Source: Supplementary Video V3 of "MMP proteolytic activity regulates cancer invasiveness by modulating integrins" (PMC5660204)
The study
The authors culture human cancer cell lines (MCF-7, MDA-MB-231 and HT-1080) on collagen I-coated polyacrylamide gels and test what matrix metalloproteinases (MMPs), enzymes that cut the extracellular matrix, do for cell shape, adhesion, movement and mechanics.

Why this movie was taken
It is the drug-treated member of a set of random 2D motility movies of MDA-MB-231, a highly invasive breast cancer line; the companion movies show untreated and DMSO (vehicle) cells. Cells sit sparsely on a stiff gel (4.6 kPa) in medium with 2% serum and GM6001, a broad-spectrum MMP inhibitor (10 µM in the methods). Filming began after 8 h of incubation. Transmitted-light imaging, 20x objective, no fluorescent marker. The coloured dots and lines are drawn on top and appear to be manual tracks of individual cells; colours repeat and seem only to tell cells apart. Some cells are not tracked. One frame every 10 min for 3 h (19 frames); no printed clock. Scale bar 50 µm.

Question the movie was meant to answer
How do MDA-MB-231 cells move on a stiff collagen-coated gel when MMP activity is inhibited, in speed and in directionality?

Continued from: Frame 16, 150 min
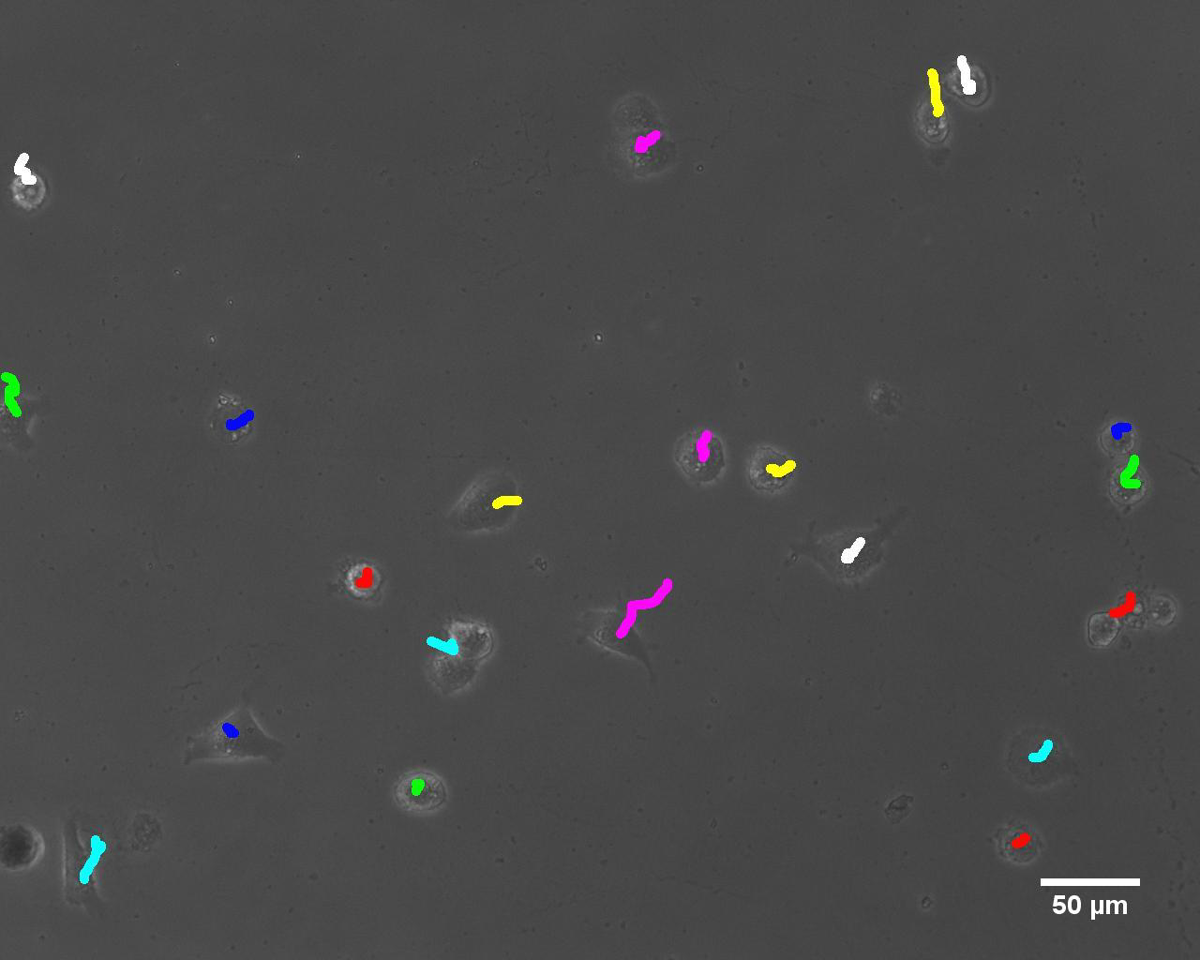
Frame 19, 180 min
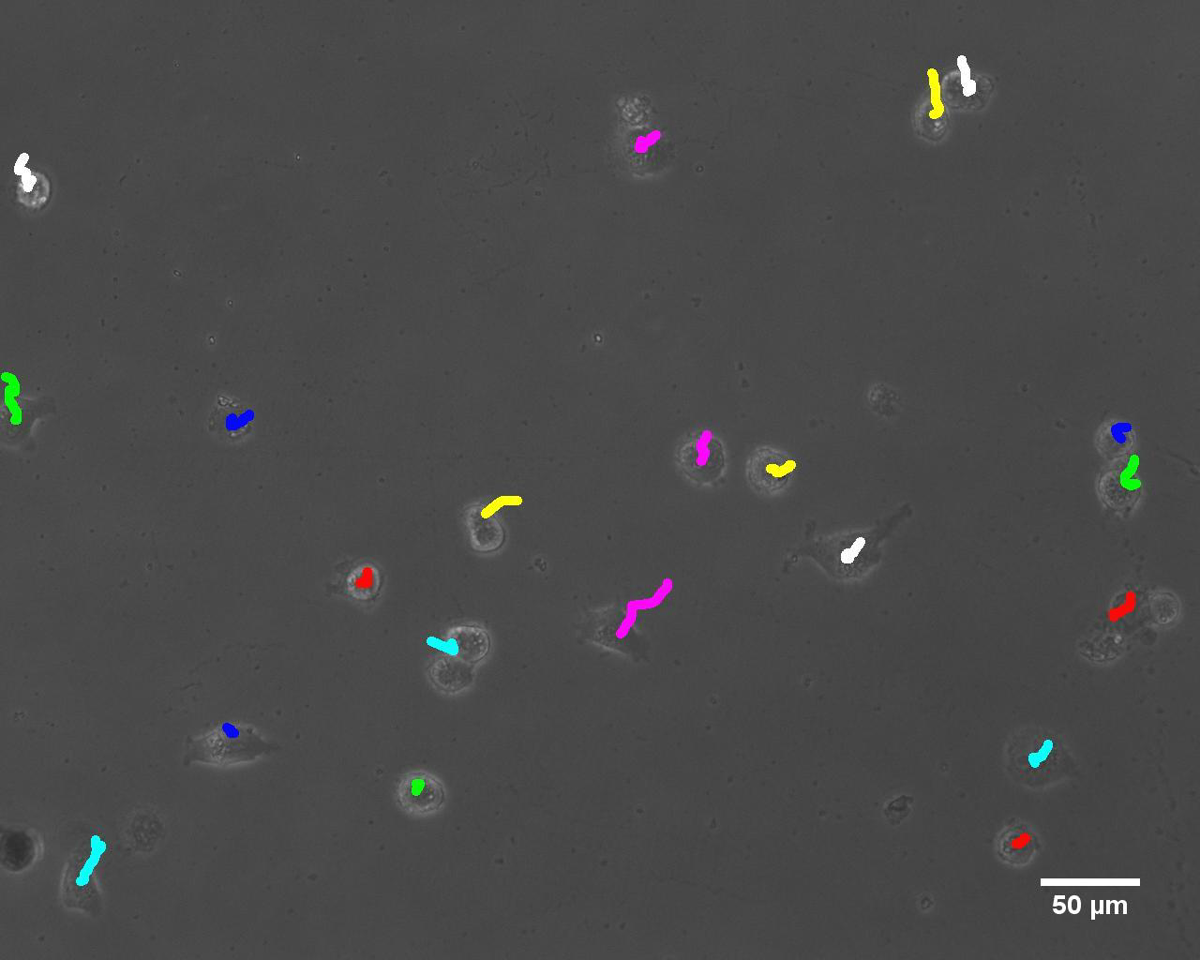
Adhesions let go in several cells, and spread shapes collapse faster than they were built. The earlier crawler near the centre goes from a tapered shape about 35 µm long to a bright ball about 21 µm across between 150 and 160 min, then becomes oval and, by 180 min, unevenly pinched with a small lobe at one end. Mitotic rounding or contraction after adhesion loss would both fit; the lobe could be a bleb or an early furrow, and no completed division is visible. The three-armed cell pulls in its flank arm in the same step and becomes a spindle. The several-pointed cell shortens its long curved arm yet gains no ground, so losing an opposing anchor does not by itself restore movement.

Bodies in two clusters turn lumpy: one in the right-edge group flattens into a rough remnant by 170 min, so its earlier smoothing was not lasting recovery, and the upper body of the top pair breaks into bright lobes between 170 and 180 min. Early or completed death is likely in the first; vigorous blebbing or early death could explain the second.

Over 3 h the fastest tracked cell's mark moves about 35 µm, but the whole field drifts about 7 µm in a similar direction. Without that drift it nets about 29 µm (0.16 µm/min), and the median tracked cell about 9 µm. Shapes change readily while transport is poor, but attributing this to MMP inhibition needs the control movies.

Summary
These cells crawl when actin-driven protrusion, integrin grip on collagen, myosin pulling and rear release work together. Early on, most cells were round and weakly spread despite 8 h of incubation. From 10 to 30 min several flattened symmetrically, and by 60 min some had broken symmetry and grown tapered extensions. Between 60 and 120 min a few moved: the isolated cell near the centre crawled, and the several-pointed cell below centre travelled farthest, turning as it went. Others grew opposing arms and stayed put, probably because traction balanced. After 120 min movement largely stalled. The central cell collapsed from tapered to round at 150–160 min, while the three-armed cell retracted one arm. Many cells stayed round throughout. Adhesion, polarity and release therefore all remained possible under GM6001, but rarely combined into sustained transport. At least four bodies abruptly lost their bright rims and became faint, static remnants: an untracked round cell at 70–80 min, two in the lower-left group at 110–120 min after ballooning, and an isolated cell left of the crawler at 140–150 min. A right-edge body followed by 170 min. Lysis is the likeliest reading, though no death marker confirms it.

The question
With MMPs inhibited, these cells move slowly. The whole field drifts about 7 µm over 3 h, which inflates or distorts every track. Corrected, the fastest cell nets about 29 µm (0.16 µm/min) and the median tracked cell about 9 µm (0.05 µm/min), so many short tracks show little true migration. The clump's early 18–20 µm jump was probably passive. The fastest cell turns around 90–120 min yet nets roughly two-thirds of its path length, so low directionality is not universal.

The companion movies help. Measured the same way, tracked vehicle cells net a median of about 19 µm and up to 80 µm, and untreated cells about 25 µm and up to 62 µm. Slower transport under GM6001 is therefore suggested. But each condition is one field of about 20 tracks, and dying cells lower the GM6001 median. Vehicle cells are also often round at the start and some bleb, while untreated cells begin well spread, so rounding cannot be assigned to MMP inhibition alone.

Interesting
First, cells to the right of centre and at lower left kept opposing arms for over an hour while nearly stationary (80–150 min). Balanced traction could uncouple polarity from transport. I am moderately sure of the pattern, less of the cause. Traction force microscopy on these gels, with cutting of one arm, would test it.

Second, some cells spread, polarised and collapsed while similar neighbours stayed round. They may differ in integrin levels, adhesion strength or cell-cycle stage. The heterogeneity is clear, its origin a guess. Paxillin and cell-cycle reporters, plus collagen-density mapping, could separate these, with vehicle cells as controls.

Third, the ballooning and sudden fading resemble secondary necrosis, in which apoptotic blebbing progresses to membrane ballooning and lysis (PMC5216131). I am fairly confident these cells died, but not of the route or of any role for GM6001, because blebbing cells also occur in the vehicle field. A caspase reporter and a membrane-integrity dye, counted in all three conditions, would test both.

